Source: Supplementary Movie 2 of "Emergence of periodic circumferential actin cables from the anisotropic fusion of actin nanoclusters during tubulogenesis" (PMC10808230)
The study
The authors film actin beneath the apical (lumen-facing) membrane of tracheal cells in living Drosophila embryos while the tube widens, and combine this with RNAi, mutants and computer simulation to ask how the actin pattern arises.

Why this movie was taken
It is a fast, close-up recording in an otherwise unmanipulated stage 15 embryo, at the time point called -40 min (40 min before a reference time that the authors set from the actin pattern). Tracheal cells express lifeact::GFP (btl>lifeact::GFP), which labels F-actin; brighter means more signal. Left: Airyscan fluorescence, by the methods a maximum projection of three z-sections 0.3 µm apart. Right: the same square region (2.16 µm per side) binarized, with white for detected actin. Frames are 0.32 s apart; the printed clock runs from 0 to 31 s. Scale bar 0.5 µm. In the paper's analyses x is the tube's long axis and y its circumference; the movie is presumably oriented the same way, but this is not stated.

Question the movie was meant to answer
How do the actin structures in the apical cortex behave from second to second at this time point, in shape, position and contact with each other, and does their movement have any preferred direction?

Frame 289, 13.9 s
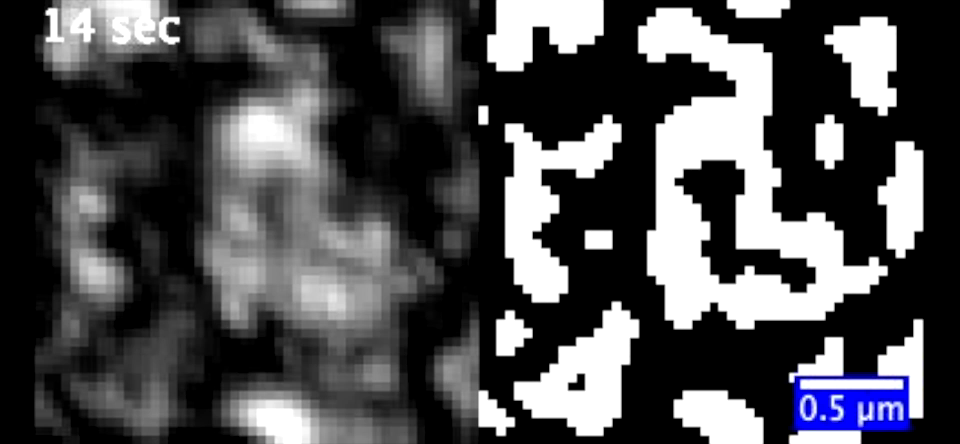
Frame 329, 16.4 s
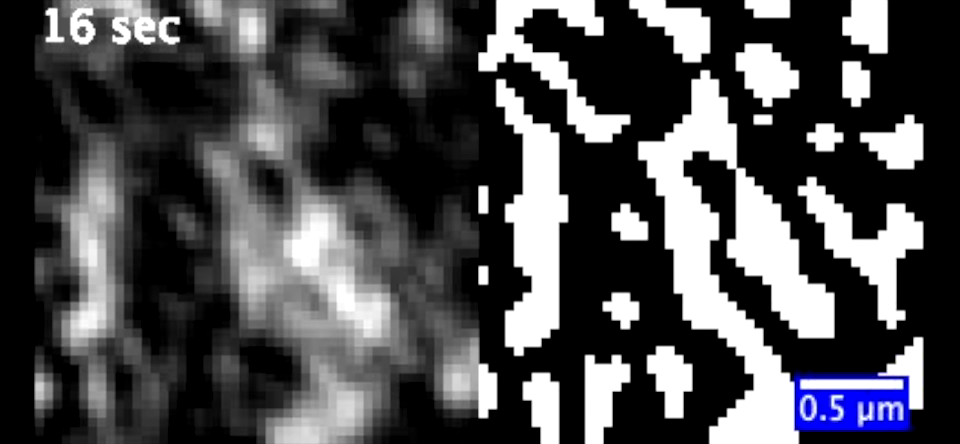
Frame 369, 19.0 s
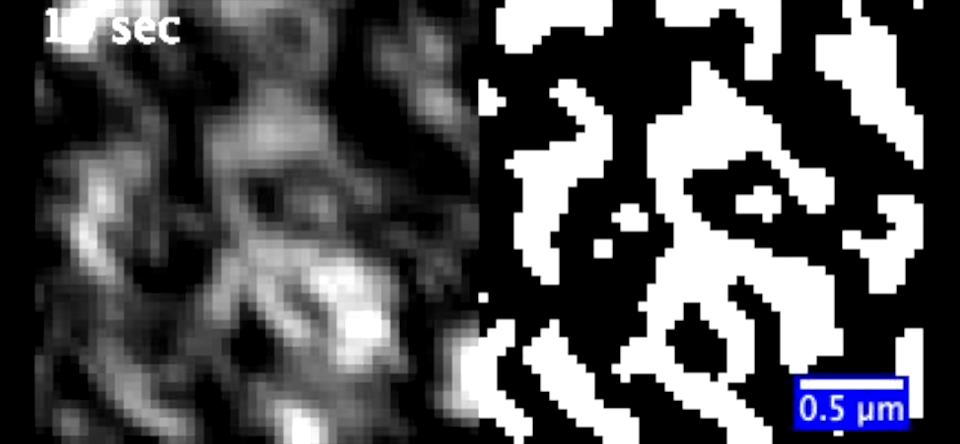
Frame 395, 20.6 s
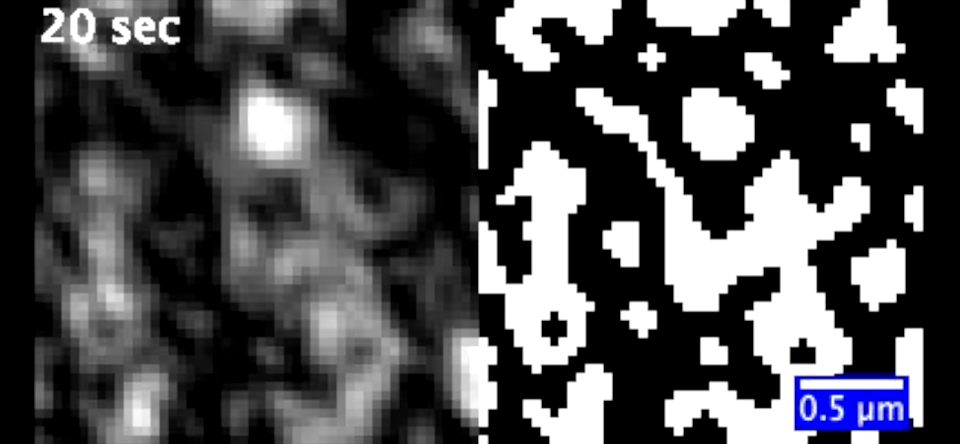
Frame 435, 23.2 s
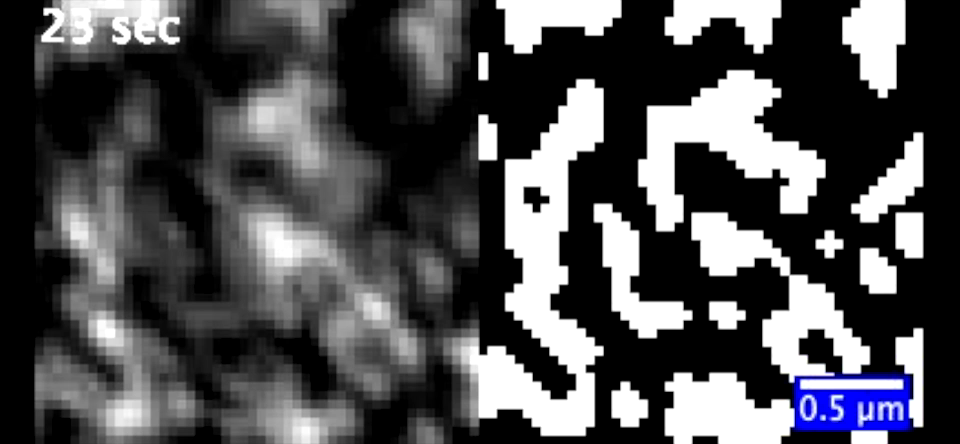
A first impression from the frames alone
The lasting actin places may already form widely spaced columns along the presumed circumference. The frames show that the upper-centre focus and the inner lower place share almost the same position along the presumed tube axis (for example 17.7, 20.6, 24.7, 26.6 and 27.5 s). The edge assembly lies only slightly off that line. The circumferential rod forms a second line. The outer lower place, near where the first rod stood at 0 s, could mark a third. By eye, neighbouring lines are roughly 0.8-0.9 and 0.5-0.7 µm apart. The inward shift of the lower actin puts more of it under the upper focus, and the notes report that the gap between these two sites became less dark. From other work, this cortex later forms regularly spaced circumferential bundles. The inference is that order may begin as stable sites in register, with the space between them filled later, before parallel filaments are evident. With about five places in one small square, chance alignment is a serious alternative.

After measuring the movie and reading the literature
Early actin "columns": no better than chance shown
In one tiny patch of fly airway filmed 40 minutes before actin rings appear, a few longer-lived actin spots come to line up late in the film, but scattered spots could do the same and one such patch is too small to tell hidden order from chance.

Limit first: this is one field of one cell at -40 min. It cannot be followed to 0 min, because Movie 2 was not found in any field of Movie 1, and no mutant movie is available.

Before cables form, apical actin in the trachea exists as restless clusters. The reader proposed that longer-lived places already stand in columns along the presumed circumference. The places exist: patterns stay correlated at 0.52 after 8 s, and the 14-32 s average peaks at x = 0.32 (rod), 1.19 (upper and inner lower), 1.36 (edge) and 1.62 µm (outer lower). Gaps are near those quoted, about 0.9 and 0.4-0.5 µm.

The columns are less secure. The inner-lower peak moves from 1.45 to 1.19 µm and the rod from 0.24 to 0.37 µm. Upper and lower actin come within 0.10 µm only in the last 6 s, although upper and edge places stay within 0.2 µm throughout. Register is thus reached by drift, not held by stable sites. The gap between them brightens against the frame but not consistently against its two peaks.

Randomly moving the same blobs gives comparable vertical contrast (p = 0.165-0.27) and axial regularity (p = 0.24-0.38). Vertical contrast relative to all angles comes closer, p = 0.068-0.087. Movie 3, with cables, passed for regularity in its first 14 s (p = 0.001) and overall (p = 0.018), but not at 14-32 s (p = 0.21). Planting columns in Movie 2 showed how weak the test is: columns 0.86 µm apart were found in at most 67% of trials, those at 0.45 µm in at most 17%. Weak columns could be missed.

Movie 1 gives 0 of 5 significant tiles at -40 min, but only 2 of 13 at 0 min for vertical contrast, so it argues little. Movie 2's vertical preference (2.14) is above all five -40 min tiles of Movie 1. A mildly early-oriented cell is a fair rival, though without the rod the coherency falls to 0.19 and the paper's mean direction at this time is nearer longitudinal.

The paper reports 450 nm cables and orientation before connectivity, and near-isotropic motion at -40 min; early sites in register were not found in the parts read.

Conclusion: lasting places are confirmed in 1 of 1 field. Columns are not shown beyond chance; "not real" here means unsupported as a pattern, not excluded. Cause and mechanism are untested.

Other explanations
1. Mild early circumferential texture in this cell, without periodic columns (about 20% as main cause). For: orientation 77-85 deg, the 2.14 ratio, p=0.068, and wide sample spread in Fig. 1h. Against: coherency only 0.25-0.27 in averages, 0.19 without the rod; mean direction at -40 min in Fig. 1h is about 20 deg, nearer longitudinal. The axis of Movie 2 itself could not be verified.
2. True forerunners of cables in register (about 6%). For: the low power leaves it open; gaps resemble two and one times 450 nm, but post hoc. Against: moving, unequal lines; no support in a check. Movie 2 was not located in Movie 1 (best r 0.57-0.65 against 0.91 at 0 deg for Movie 3 in the 0 min field).
3. Blur from scanning or processing (about 4%). Difference-frame correlation is slightly longer in y than x (0.57 vs 0.50 at 86 nm) and along one diagonal (0.41 vs 0.22), enough to tilt small textures, not to set lines 0.5-0.9 µm apart.

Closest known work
PMC10808230 (opened; nearest): same cortex; nanoclusters orient, then fuse into periodic cables. What would be left as new is only that lasting sites are in register at -40 min, which is not established here.
PMC4764556 (opened, passages): actin rings at early to mid stage 16 precede taenidial folds; nothing on stage 15 sites in those passages.
PMC6704121 (opened, passages): zebrafish microridges begin as actin punctae that might fuse; different tissue, no columns.

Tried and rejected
Unnormalised surrogate test: Movie 3's brightness gradient made the positive control fail; repeated after local normalisation. First template match gave invalid values, redone. Movie 1 tiles as a strong negative: rejected, since the surrogate test misses most 0 min tiles. 2 x 450 nm match rejected as post hoc. Movie 4 (simulation) not opened. Not possible: same field to 0 min, many -40 min cells, DAAM mutants.

